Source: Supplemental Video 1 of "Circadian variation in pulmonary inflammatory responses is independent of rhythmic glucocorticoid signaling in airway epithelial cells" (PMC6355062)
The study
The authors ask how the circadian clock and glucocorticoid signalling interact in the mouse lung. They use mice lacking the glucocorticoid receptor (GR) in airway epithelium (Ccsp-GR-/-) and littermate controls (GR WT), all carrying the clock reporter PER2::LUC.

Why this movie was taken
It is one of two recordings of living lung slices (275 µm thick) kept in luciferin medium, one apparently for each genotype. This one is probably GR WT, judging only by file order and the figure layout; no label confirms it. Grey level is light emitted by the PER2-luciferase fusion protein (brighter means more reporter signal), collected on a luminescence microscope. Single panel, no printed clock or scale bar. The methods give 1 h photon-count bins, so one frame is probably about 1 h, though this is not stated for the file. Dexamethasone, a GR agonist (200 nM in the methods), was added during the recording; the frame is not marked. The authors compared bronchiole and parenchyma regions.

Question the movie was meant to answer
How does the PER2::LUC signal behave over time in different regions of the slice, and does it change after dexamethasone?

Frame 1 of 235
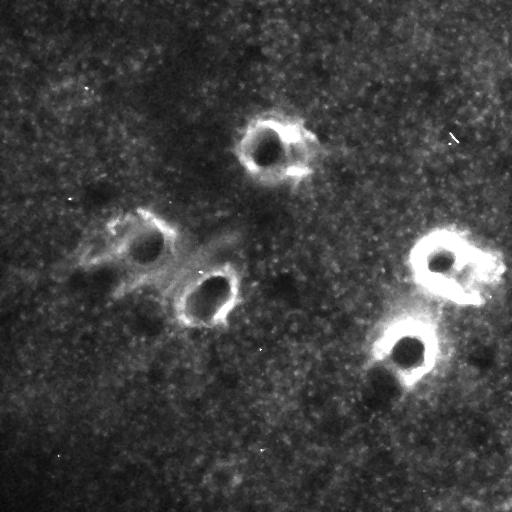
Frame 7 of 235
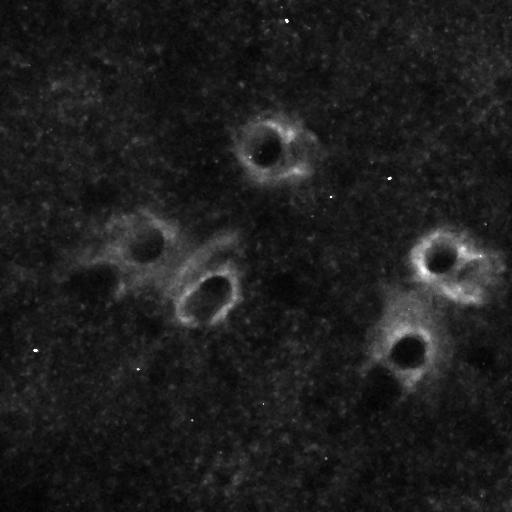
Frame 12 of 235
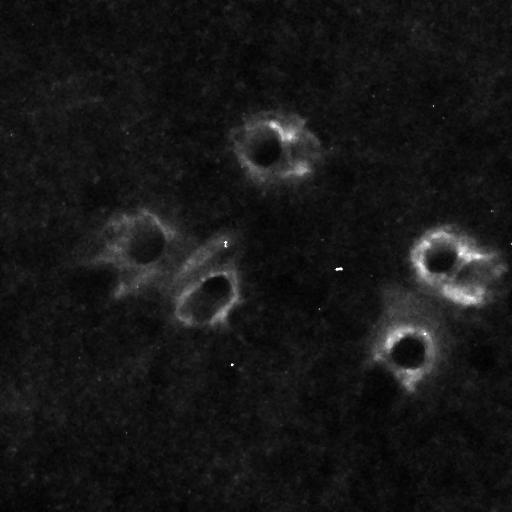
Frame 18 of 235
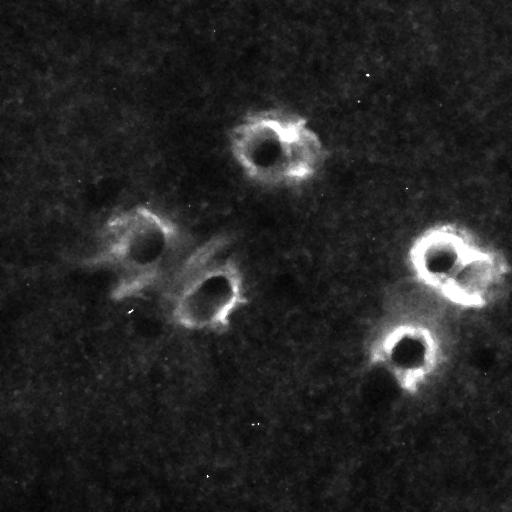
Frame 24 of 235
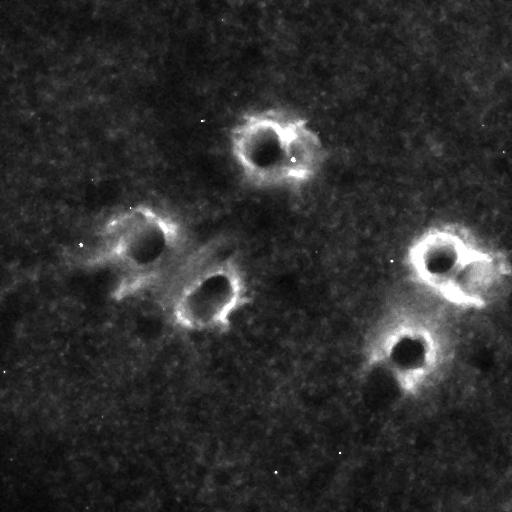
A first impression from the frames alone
Both handling events, with and without a likely drug addition, precede a bright parenchymal state and a steep fall. Seen: the parenchyma starts brighter at frame 1 than at any later crest before 149, then falls steeply to frame 12. After the jump at 149 it again becomes bright, crests near 158 and falls steeply by 168-170. Known: slicing, fresh medium and glucocorticoids can each induce Per genes or align clocks. Inference: frame 1 may catch the tail of a pulse set off by preparing the slice, so the large pulse after 149 may be partly a generic parenchymal response to handling and not specific to dexamethasone. The airways also start bright, but they repeat strong crests, whereas the parenchyma recovers little of its starting level until it is handled again.

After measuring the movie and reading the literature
Lung slice starts bright and brightens after disturbance
The gas-exchange tissue of both recorded mouse lung slices starts bright and fades, and it brightens and fades again after a disturbance that probably included dexamethasone; much of the first fade can be one turn of the daily clock plus a start-up excess, and no recording without the drug exists to show whether handling alone could cause the second.

The decisive test cannot be run: no recording shows a damped slice given vehicle and fresh medium. The cause of both bright states is therefore inferred.

The observation stands. In 6 of 6 parenchyma boxes of this movie and 4 of 4 of the other, the first frame is brighter than any later crest before the disturbance. Here parenchyma falls from 50.9 to 16.9 by frame 12, jumps from 4.6 to 40.3 at frame 149, crests at 78.9 and falls to about 17.

The reader's tissue contrast is half supported. In this movie airways regain more of their starting light than parenchyma, even in unclipped pixels (0.84-0.99 against 0.58-0.76). In the second slice the order is reversed. Airways also fall at both events.

Is the first fall just one turn of the clock? Partly. Timing fits a rhythm cresting near frame 1. But parenchyma's first fall is larger than its next in all ten boxes, and the second slice starts 34-43% above the extrapolated rhythm whatever baseline is used, fading over about seven frames. In this slice the excess is about 20%, depends on the baseline and is essentially absent in three of six boxes. Luciferase light is known to be unsteady in the first 12 h, so a technical transient could supply the excess; a preparation response could too.

The second event mixes two things. The jump is 9- to 12-fold in all tissues within one frame, which suggests restored substrate, medium or focus. The following cycles have much larger relative amplitude than the faded ones before. In the second slice parenchyma crests six to ten frames early in 4 of 4 boxes, with no jump, while its 2 airways, probably lacking GR, keep roughly their timing, one of them about an hour late. DMSO-treated slices show no new pulse. In isolated macrophages the large new cycle needs GR, yet GR-depleted cells still show an abrupt rise and decay at dosing. This favours dexamethasone for the restored rhythm, but leaves room for a brief transient from dosing itself.

The paper reports the dexamethasone reset, but its detrending omits the bright start and turns the jump into an artificial dip in Figure 3C. The nearest known result is from heart, where medium exchange itself shifts the clock. What remains is a request for a control: a lung parenchymal handling response is possible, not shown, and unlikely to be the main cause of the second pulse.

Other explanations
1. Handling response of parenchyma (reader's). For: first fall exceeds the next in 6 of 6 and 4 of 4 boxes; sa2 excess does not depend on baseline; tissue contrast in main; GR-depleted macrophages jump at dosing; medium exchange shifts PER2::LUC atrium by about 4 h. Against: airways share both falls; frame 1 is already near a crest while the later crest comes about 10 frames after disturbance; DMSO slices show no pulse. About 15% as a material part of the second pulse; about 25% that a preparation response contributes to the first.
2. Luciferin restoration alone revealing a faded rhythm. For: near-uniform jump; in main, extrapolated crests of A1 and A5 overlap 158. Against: A3 (160.8, 158.6-162.5) and parenchyma do not overlap; log peak-to-peak per cycle is 0.07-0.18 at frames 103-148 and 0.90-1.18 after 149, though an unknown black level could compress the dark cycles; sa2 shifts without a jump. About 15%.
3. Start-up transient as the whole first fall: excluded as sole cause where later cycles show the same trough timing; plausible as the excess.
4. Refocus or reframing at 149: field shifts and texture changes; can add to the jump, not to the later smooth cycle.

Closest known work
Nearest: PMC3479129 (opened): in PER2::LUC heart atrium, exchanging medium, even without serum, shifts phase about 4 h while merely moving the dish does not, and culturing time affects phase. Same idea, different tissue. Left as new: only the untested possibility that lung parenchyma does the same. PMC6355062 (source, opened): same slices, reports the dex reset, not the raw start or jump. PMC5117186 (opened): luciferin level alters apparent PER2::LUC amplitude and phase in fibroblasts; signal fluctuates for 12 h. PMC10193295 (opened): lung slices reset by dex, mRNA only. PMC12184798 (opened): preincubation medium alters ocular rhythms.

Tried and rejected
First airway tracking drifted off target; replaced by hand-set positions. My explanation of the tissue contrast by clipping failed on unclipped pixels. My claim that the excess ends by frame 4 held for the main mask with a quadratic baseline but not in sa2. Airway backward fits overshoot the observed frame 1 and are not used. Phase correlation and template matching are weak across 149 (r 0.67). Display grey levels with unknown black level make folds in the dark frames approximate.

